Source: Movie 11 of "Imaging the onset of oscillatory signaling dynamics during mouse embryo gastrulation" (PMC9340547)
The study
The authors culture living mouse embryos on a light-sheet microscope from gastrulation to somite stages, film a reporter of the segmentation clock gene Lfng, and test the role of Notch signalling in its activity.

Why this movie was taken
To follow reporter activity and tissue segmentation in the same embryo. It is a LuVeLu;R26-H2BmCherry embryo with no drug treatment, filmed from the late allantois bud stage. LuVeLu (cyan/light blue) is a Venus reporter driven by Lfng regulatory sequence; H2BmCherry (red) marks nuclei. Segment boundaries can be seen as clefts between nuclei. The distal side faces the objective, posterior is up. Left panel: both signals; right panel: same embryo, H2BmCherry only. Some Venus signal bleeds into the red channel. The paper's related still is a maximum intensity projection; the movie's projection is not stated. The printed clock runs from 00:00 to 19:30 h (about 15 min per distinct frame, calculated). Scale bar 200 µm.

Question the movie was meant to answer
When and where do clefts between nuclei appear, and how do they relate in time and position to the LuVeLu signal?

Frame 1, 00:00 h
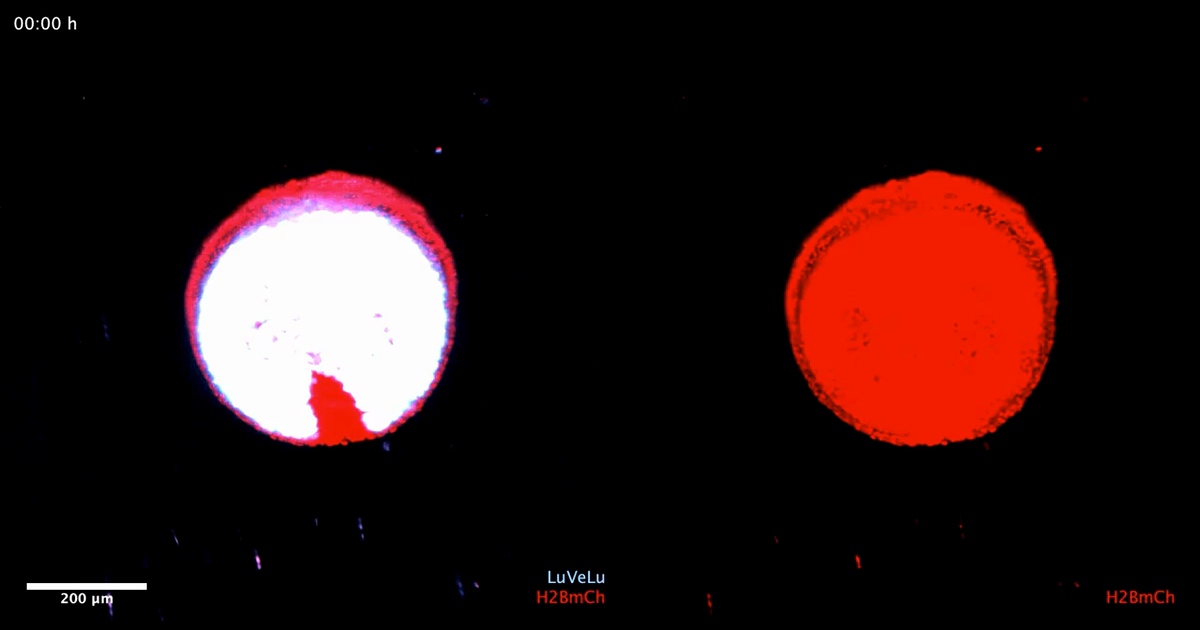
The embryo is a late allantois bud-stage cup seen from its distal tip, shortly before somites would be expected. Epiblast cells ingress through the posterior primitive streak and spread as mesodermal wings, part of which becomes paraxial mesoderm. In older embryos, presomitic cells run a segmentation clock: Notch signalling drives pulses of Lfng, whose enzyme modifies Notch and feeds back on the pathway. These pulses sweep anteriorly about every two hours, and cells later separate at clefts to form somites. The short-lived Venus of LuVeLu tracks this Lfng activity, while H2BmCherry nuclei should reveal clefts as nuclear-free gaps. The movie can therefore test whether early reporter activity already foreshadows where tissue segments.

At the start, LuVeLu is strong across most of the distal cup and both lateral flanks. It is absent or much weaker in an anterior midline wedge, probably axial and anterior tissue outside the paraxial mesoderm, and in the outer rim, probably more proximal tissue. The reporter is thus already on and roughly bilateral, but one frame cannot show whether it oscillates, and saturation hides internal differences. No clefts are visible; saturated nuclear signal with Venus bleed-through could mask small ones, so their absence is only provisional.

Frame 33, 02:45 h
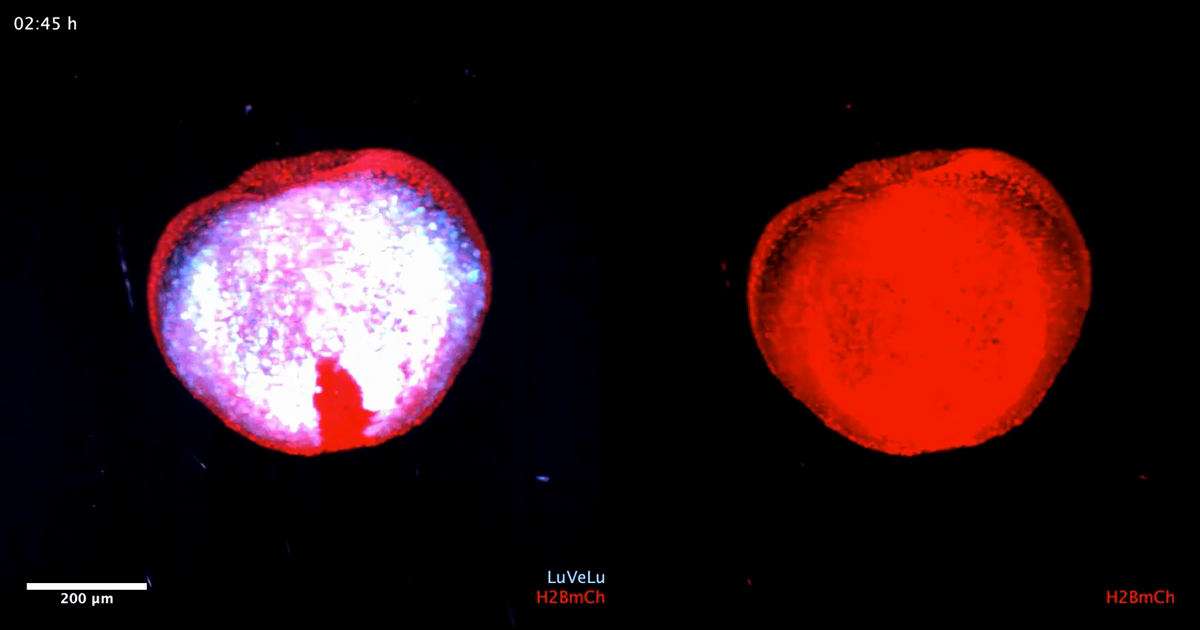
LuVeLu activity is falling without being switched off, and the fall is not smooth. Weaker cells appear first in the distal region just posterior to the tip of the anterior midline wedge, mainly on one side. They then spread across the cup, leaving bright cells among dim ones, with the opposite half stronger. Between about 01:45 and 02:15 h this decline pauses: weakened distal cells on both sides recover slightly, then dim again by 02:45 h, while the wedge stays constant. Lfng transcription has probably dropped and the unstable Venus is being cleared, with a faint pulse riding on the decline. Saturation hides its true size, and one small recovery cannot establish a rhythm. The uneven start argues against uniform bleaching, although changing tissue depth may contribute, since H2BmCherry also dims along the flanks.

The wedge stays LuVeLu-negative with a sharp border, supporting a distinct cell population there. Meanwhile the embryo widens from roughly 460 to 580 µm and its posterior rim becomes indented, probably through growth and tissue reshaping. No line of separated nuclei is visible, so this reporter change precedes any detectable cleft.

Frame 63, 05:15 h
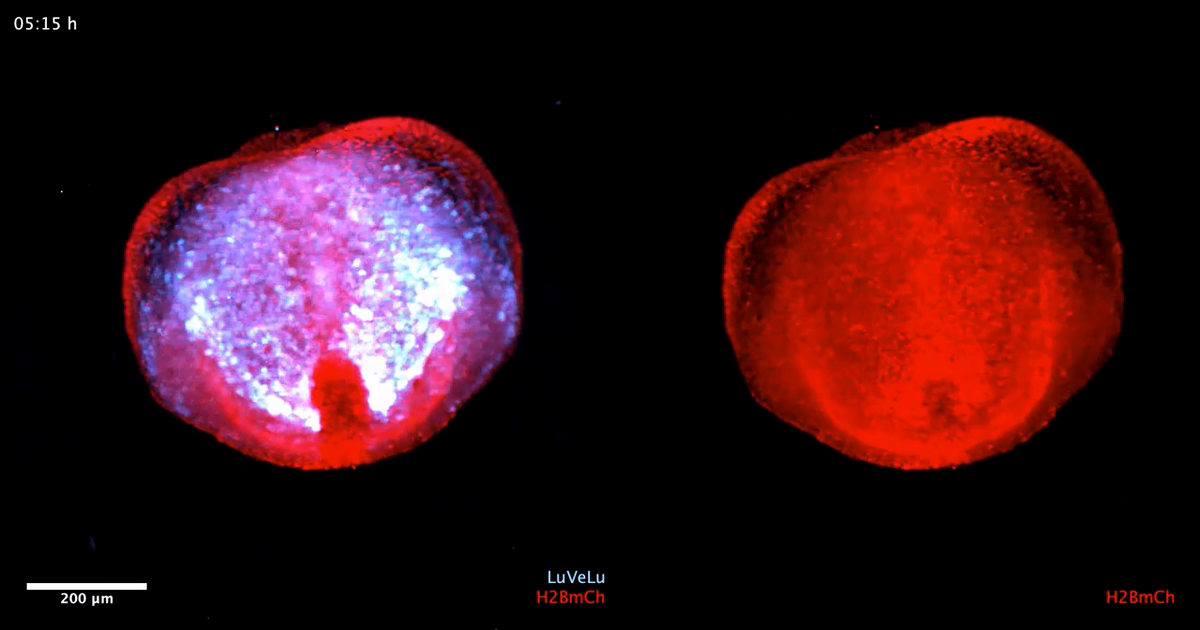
The paraxial mesoderm now shows its first clear Lfng pulse. LuVeLu falls in the distal and posterior cells until about 04:00-04:15 h, leaving bright cells in two bands that converge on the midline wedge. By 04:45 h scattered cells posterior to the bands brighten again, and by 05:15 h many are bright, more strongly on one side. Renewed Lfng transcription best explains this rise: LuVeLu about doubles there, while the H2BmCherry channel rises only about 4%, which Venus bleed-through could produce. In other LuVeLu embryos from this study, a long high phase also declines before the repeated pulses, so the fall from the start is probably not itself a clock cycle. A further rise is needed to establish a period. The persistent bands suggest a wave slowing anteriorly, but cell movement could also contribute.

The wedge remains LuVeLu-negative. It now contains a nuclear-poor patch, perhaps the node or notochordal plate, whose midline position argues against a somite cleft. Anterior to the bands, a LuVeLu-poor nuclear arc emerges, but no separated blocks or clefts appear while the embryo widens to about 670 µm. H2BmCherry also dims in the LuVeLu-poor rim, so declining bleed-through alone does not explain its loss.

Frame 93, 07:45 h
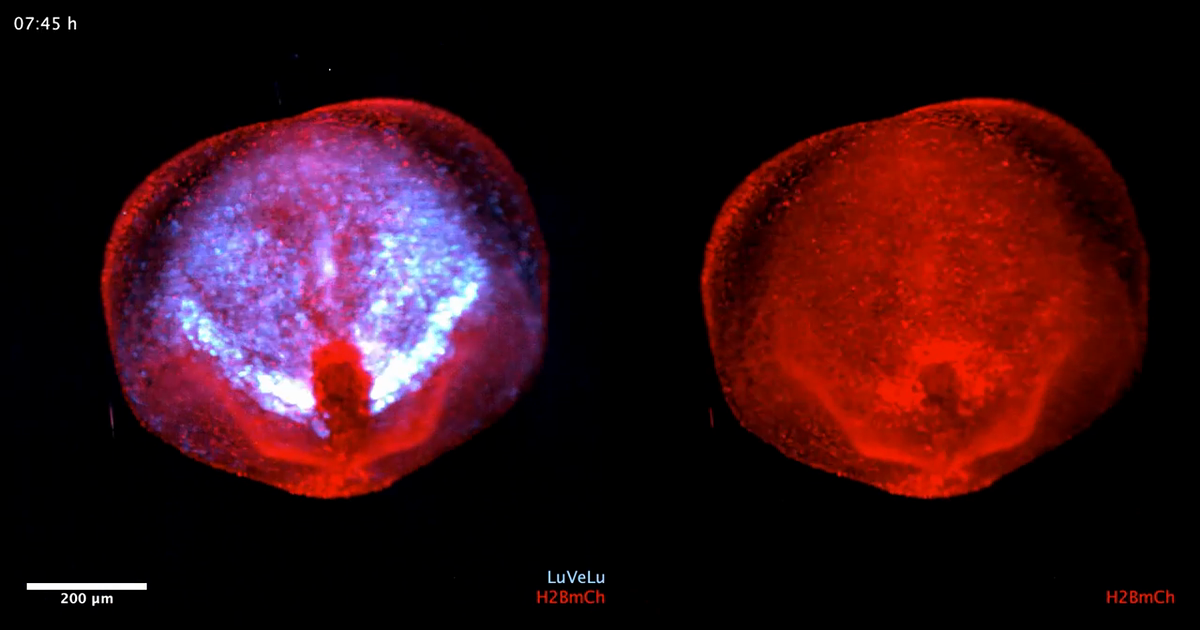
The presomitic mesoderm now shows a second Lfng pulse, so these cells are oscillating before any segmentation is visible. After the rise at 04:45-05:15 h, LuVeLu falls again in the posterior cells, most deeply beside the midline by about 06:30-06:45 h. It returns there from about 07:15 h and is widespread by 07:45 h, again stronger on one side. Rises about 2.5 h apart roughly match the two-hour clock known from older embryos, although two cycles and coarse sampling give only an estimate.

As posterior cells dim, the previous pulse condenses into two narrow, sharp-edged bands on either side of the wedge. This fits a wave slowing and stopping anteriorly, perhaps marking the front of the presomitic mesoderm. A midline streak behind the wedge, probably primitive streak, stays LuVeLu-positive throughout.

The LuVeLu-poor anterior arc sharpens into a V, probably the forming head folds. No H2BmCherry cleft borders the bands; the brighter nuclear signal at their medial ends may be partly Venus bleed-through.

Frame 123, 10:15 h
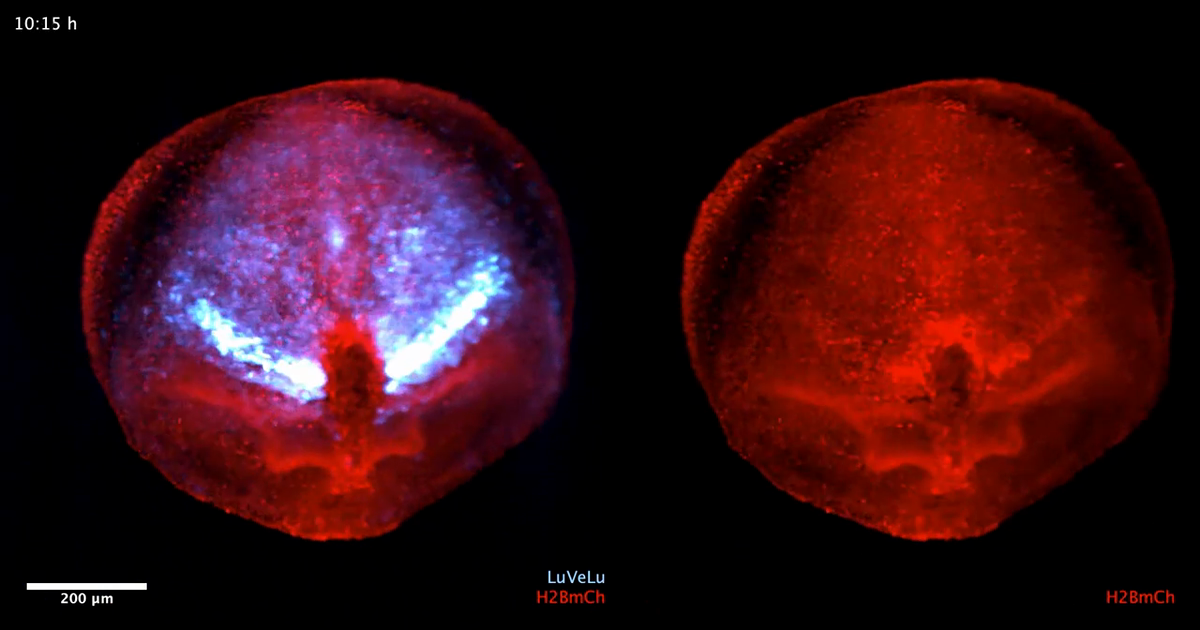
The second Lfng pulse now completes its sweep through the presomitic mesoderm, strengthening the case for a travelling wave. LuVeLu peaks at about 07:45 h in posterior cells and 08:45-09:00 h near the old bands, and is brighter on one side. By 09:00 h posterior cells beside the midline have dimmed while broad anterior domains remain bright, and by 10:15 h these have narrowed to two sharp bands. Fast posterior loss and slow anterior narrowing suggest staggered shut-off of Lfng transcription and Venus clearance, not cells migrating forward. Posterior cells begin to rebrighten from about 09:30-09:45 h, most visibly on the stronger side, probably a third pulse about 2.5 h after the second.

Weakly LuVeLu-positive cells lie just anterior to the bands near the midline, probably left by the previous pulse. There, on one side, H2BmCherry shows a short dark gap beside the nuclear-poor midline patch from about 09:45 h: a candidate first cleft, but it must persist to count.

Meanwhile the anterior nuclear arc becomes lobed, probably as head folds and foregut take shape.

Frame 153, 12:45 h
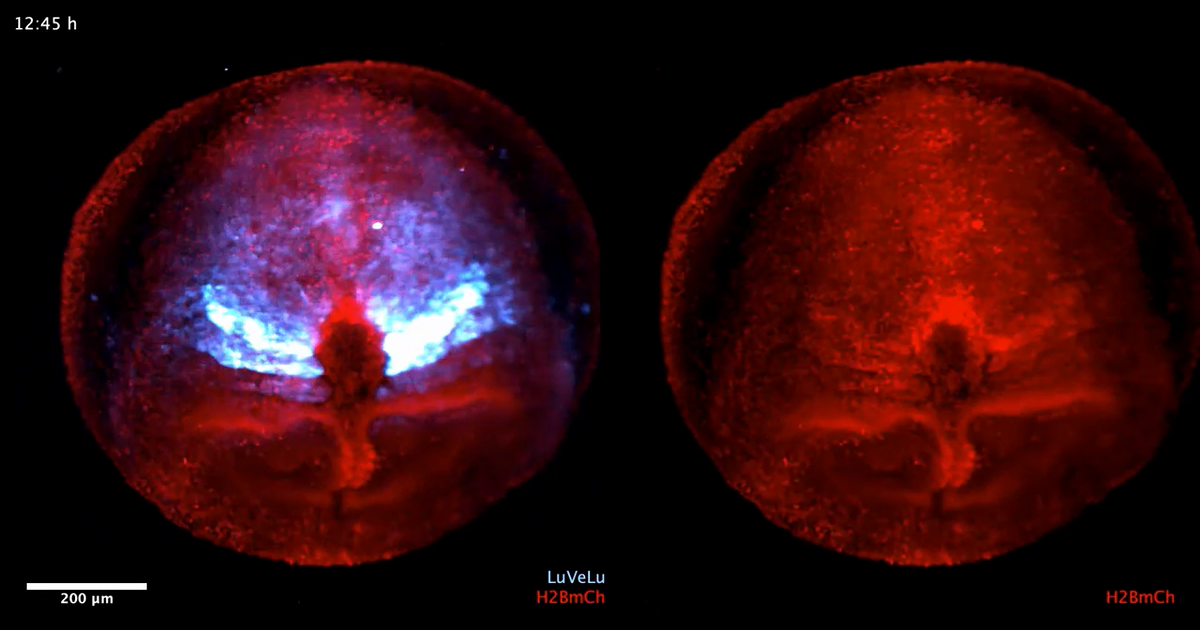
The third Lfng pulse sweeps anteriorly and settles, and the first likely clefts appear at its front. Posterior presomitic cells peak at about 10:15-10:30 h, brightest on the same side as before, and the signal reaches the anterior domains by 11:30-11:45 h. Posterior cells have largely dimmed by 12:15 h, and some on the stronger side start to rise again by 12:30-12:45 h. The third-pulse signal condenses just posterior to the old second-pulse bands, which had thinned; on the weaker side a dim line partly separates the two. Each pulse thus seems to stop farther back, as expected if the region competent to oscillate retreats posteriorly.

The candidate gap persists and lengthens. On the weaker side it becomes a continuous lateral line in H2BmCherry by about 10:45-11:15 h, and a second line forms posterior to it from about 12:00 h, at the front edge of the bright bands. The two flank a strip of fading LuVeLu about 35-40 µm long. Lines on the opposite side are fainter. Cells there are probably separating into the first somites after their Lfng activity has declined, three clear pulses into the movie.

Anteriorly, the lobed arc becomes a transverse ridge with a midline stalk, probably through head-fold and foregut shaping.

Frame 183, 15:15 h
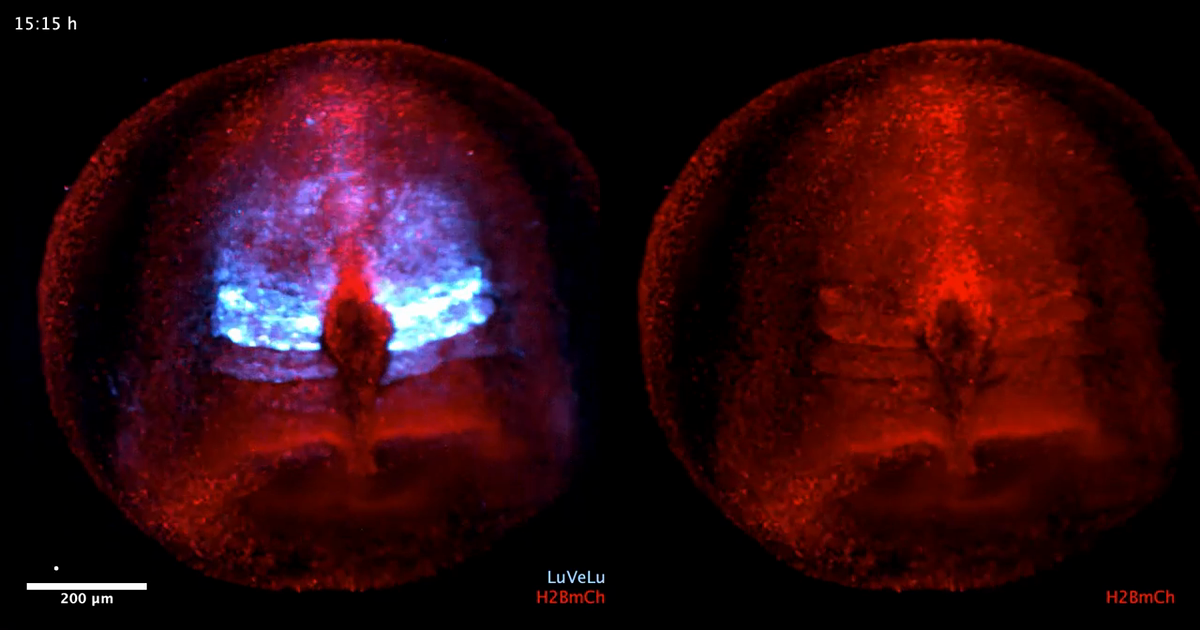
The paraxial mesoderm is now clearly segmenting while its clock keeps running. A fourth Lfng pulse shows by 13:30 h as a second bright domain behind the third-pulse bands, first beside the midline on the stronger side, then opposite. The two are split by dimmer cells until about 14:15 h, then merge by 14:45 h, roughly 2.5 h after the previous pulse.

The front of the old bands meanwhile decays into a dim strip on both sides; on the weaker side this strip is the row where the second pulse settled. The posterior of the two earlier cleft lines persists along its front. A new H2BmCherry line forms along its rear, faint on the weaker side from about 13:15 h, on both sides by 14:15-14:30 h and clearest by 15:15 h. Together they enclose a block about 50 µm long, probably a somite. The rear line coincides with the sharp step to strong LuVeLu, so cells seem to separate where declining and persistent Lfng activity meet. This supports the earlier candidate clefts, but does not prove that the step causes them.

The bands also straighten across the axis and their lateral edges sharpen, probably as paraxial mesoderm compacts. The midline stalk shortens as the head-fold region reshapes.

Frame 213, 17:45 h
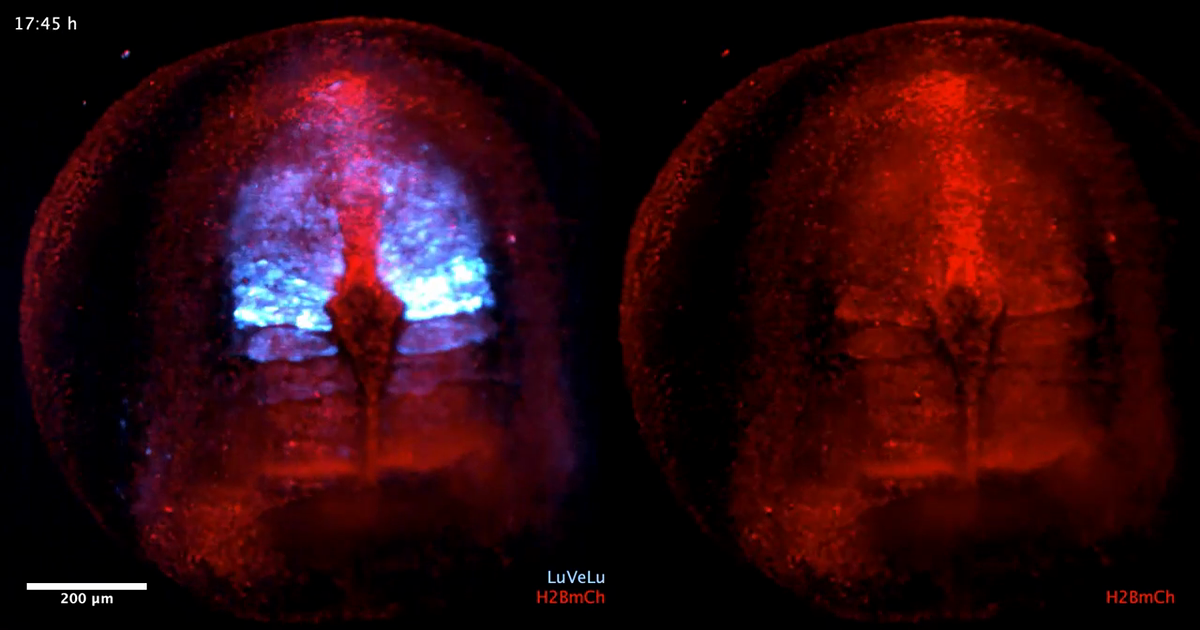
The paraxial mesoderm has cut off another block, and this one can be followed from pulse to cleft. After 15:30 h the third-pulse row loses LuVeLu, while the fourth-pulse row just behind it stays bright. H2BmCherry shows a dark line between them from about 16:15 h on the weaker side and 16:45 h on the other, clear on both by 17:00-17:15 h. When the line first appears the row ahead is still strongly LuVeLu-positive, and the step to dim cells deepens afterwards. The new block, about 60 µm long, rounds at its edges on one side, probably as its cells compact and epithelialise. The block ahead is still outlined but has almost lost LuVeLu, so reporter decline continues after separation.

Meanwhile a fifth pulse, rising among posterior cells since about 15:00-15:30 h, reaches cells beside the midline on the stronger side at about 16:00 h and opposite by 16:45-17:15 h, and merges with the fourth. One pulse and one new block per roughly 2.5 h fits clock-paced segmentation, though this remains correlation.

Just behind the midline patch the LuVeLu-poor axis lengthens, while anteriorly the midline narrows to a thin stalk, probably through axial extension.

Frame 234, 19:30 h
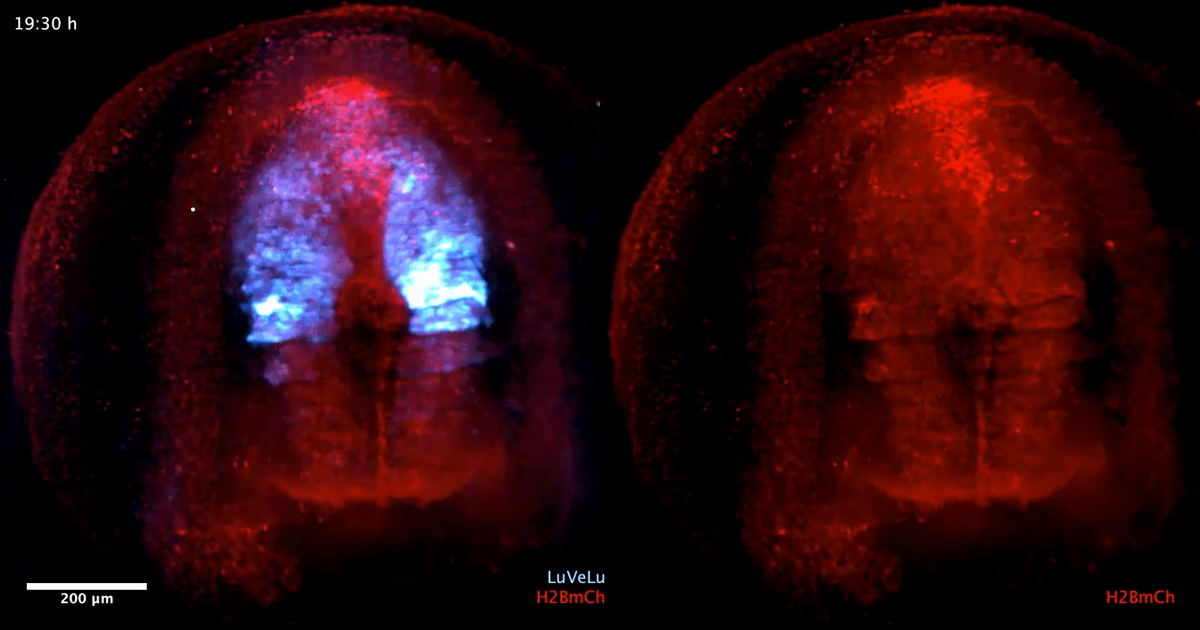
The paraxial mesoderm begins cutting off the next block while its clock starts another cycle. H2BmCherry shows a new dark line on the stronger side from about 19:00-19:15 h, clear at 19:30 h, between the fourth-pulse row and the brighter fifth-pulse cells behind it. It comes about 2.5 h after the previous cleft and encloses a block about 50 µm long. Cells on both sides still carry LuVeLu, so separation probably needs a relative difference, not complete reporter loss. The opposite side has a dimming front strip but no clear line yet. The third-pulse block keeps fading behind its cleft, while on the weaker side its medial outline blurs, perhaps because tissue shifted in depth.

Fifth-pulse cells have brightened toward the front. Behind them, after a dim interval, a sixth pulse has probably begun: posterior cells on the stronger side brighten from about 18:00 h and form a broad arm that reaches the fifth-pulse cells by 19:00 h, with a weaker rise opposite. The LuVeLu domain also tapers and lengthens posteriorly, probably through axial elongation. Overall, clocking precedes clefts by hours, and clefts then follow at the front of each settled pulse.

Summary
The paraxial mesoderm runs its Lfng clock for hours before it visibly segments. LuVeLu starts saturated at 00:00 h, then declines by about 04:00 h, with a faint recovery near 02:15 h, leaving bright cells in two bands beside a LuVeLu-negative midline. Posterior cells then rise repeatedly, from about 04:30, 07:00, 09:30, 12:15, 15:00 and 17:00-18:00 h, roughly every 2.5 h. Each rise peaks and fades first posteriorly and lasts longest anteriorly, about an hour later near the bands, as expected if Lfng transcription shuts off in a travelling sequence while unstable Venus is cleared. Later pulses settle behind earlier ones, so the oscillating region probably retreats posteriorly as tissue is added.

Clefts appear at the front of this tissue: a short gap at 09:45-10:15 h that becomes a full line by 10:45-11:15 h, then new lines from about 12:00, 13:15-14:15, 16:15-16:45 and 19:00-19:15 h. Later blocks 50-60 µm long are probably somites, and LuVeLu fades within them. Meanwhile the embryo widens, the head-fold region reshapes and the axis lengthens.

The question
The movie answers this partly: clearly for later clefts, less so for the first. H2BmCherry shows no cleft at 05:15 h, when LuVeLu is already pulsing. The first gap, beside the midline patch, lengthens and persists, so it is probably the first boundary, though it is much clearer on one side. By 15:15 h, clefts bound a dim block, its rear boundary lying at the step to strong LuVeLu. Later boundaries form at similar steps, about one per pulse. The rear cleft of a pulse's row appears roughly 7 h after that pulse rises posteriorly and 3-4 h after it settles, at the border with the next pulse's row and often while LuVeLu remains on both sides. Lfng is also known to form a stripe beside the newly forming somite border [PMC2776510], so the lasting bands need not be only a slowed wave. Early saturation, bleed-through and uncertain depth limit dating of the first cleft, and correlation does not show cause.

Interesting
1. One side of the mesoderm is brighter, but it does not lead. Posterior pulses on the stronger side run level with, or up to 0.5 h behind, the other, and several clefts show first on the weaker side, although the last appears first on the stronger. Tilt or uneven detection could explain the brightness. Moderate confidence that the brighter side does not lead, low in any true left-right difference. Test: compare normalised phase in rotated embryos and several replicates.

2. The LuVeLu domain narrows from roughly 590 µm at 10:15 h to 410 µm at 19:30 h while tapering posteriorly, although the embryo widens; its bands straighten from a V. Convergence and extension could explain this, as could lateral cells losing reporter or changing curvature. Moderate confidence in the shape change, low in its cause. Test: track nuclei in 3D, then perturb planar cell polarity.

3. The 16:15-16:45 and 19:00-19:15 h clefts begin between two LuVeLu-positive populations, and at the first the step deepens afterwards. Cells may read a relative difference, or Venus may outlast transcription. Moderate confidence in the observation, low in its interpretation. Test: image nascent Lfng RNA and Mesp2 at forming clefts, and manipulate Notch activity in mosaic cells.

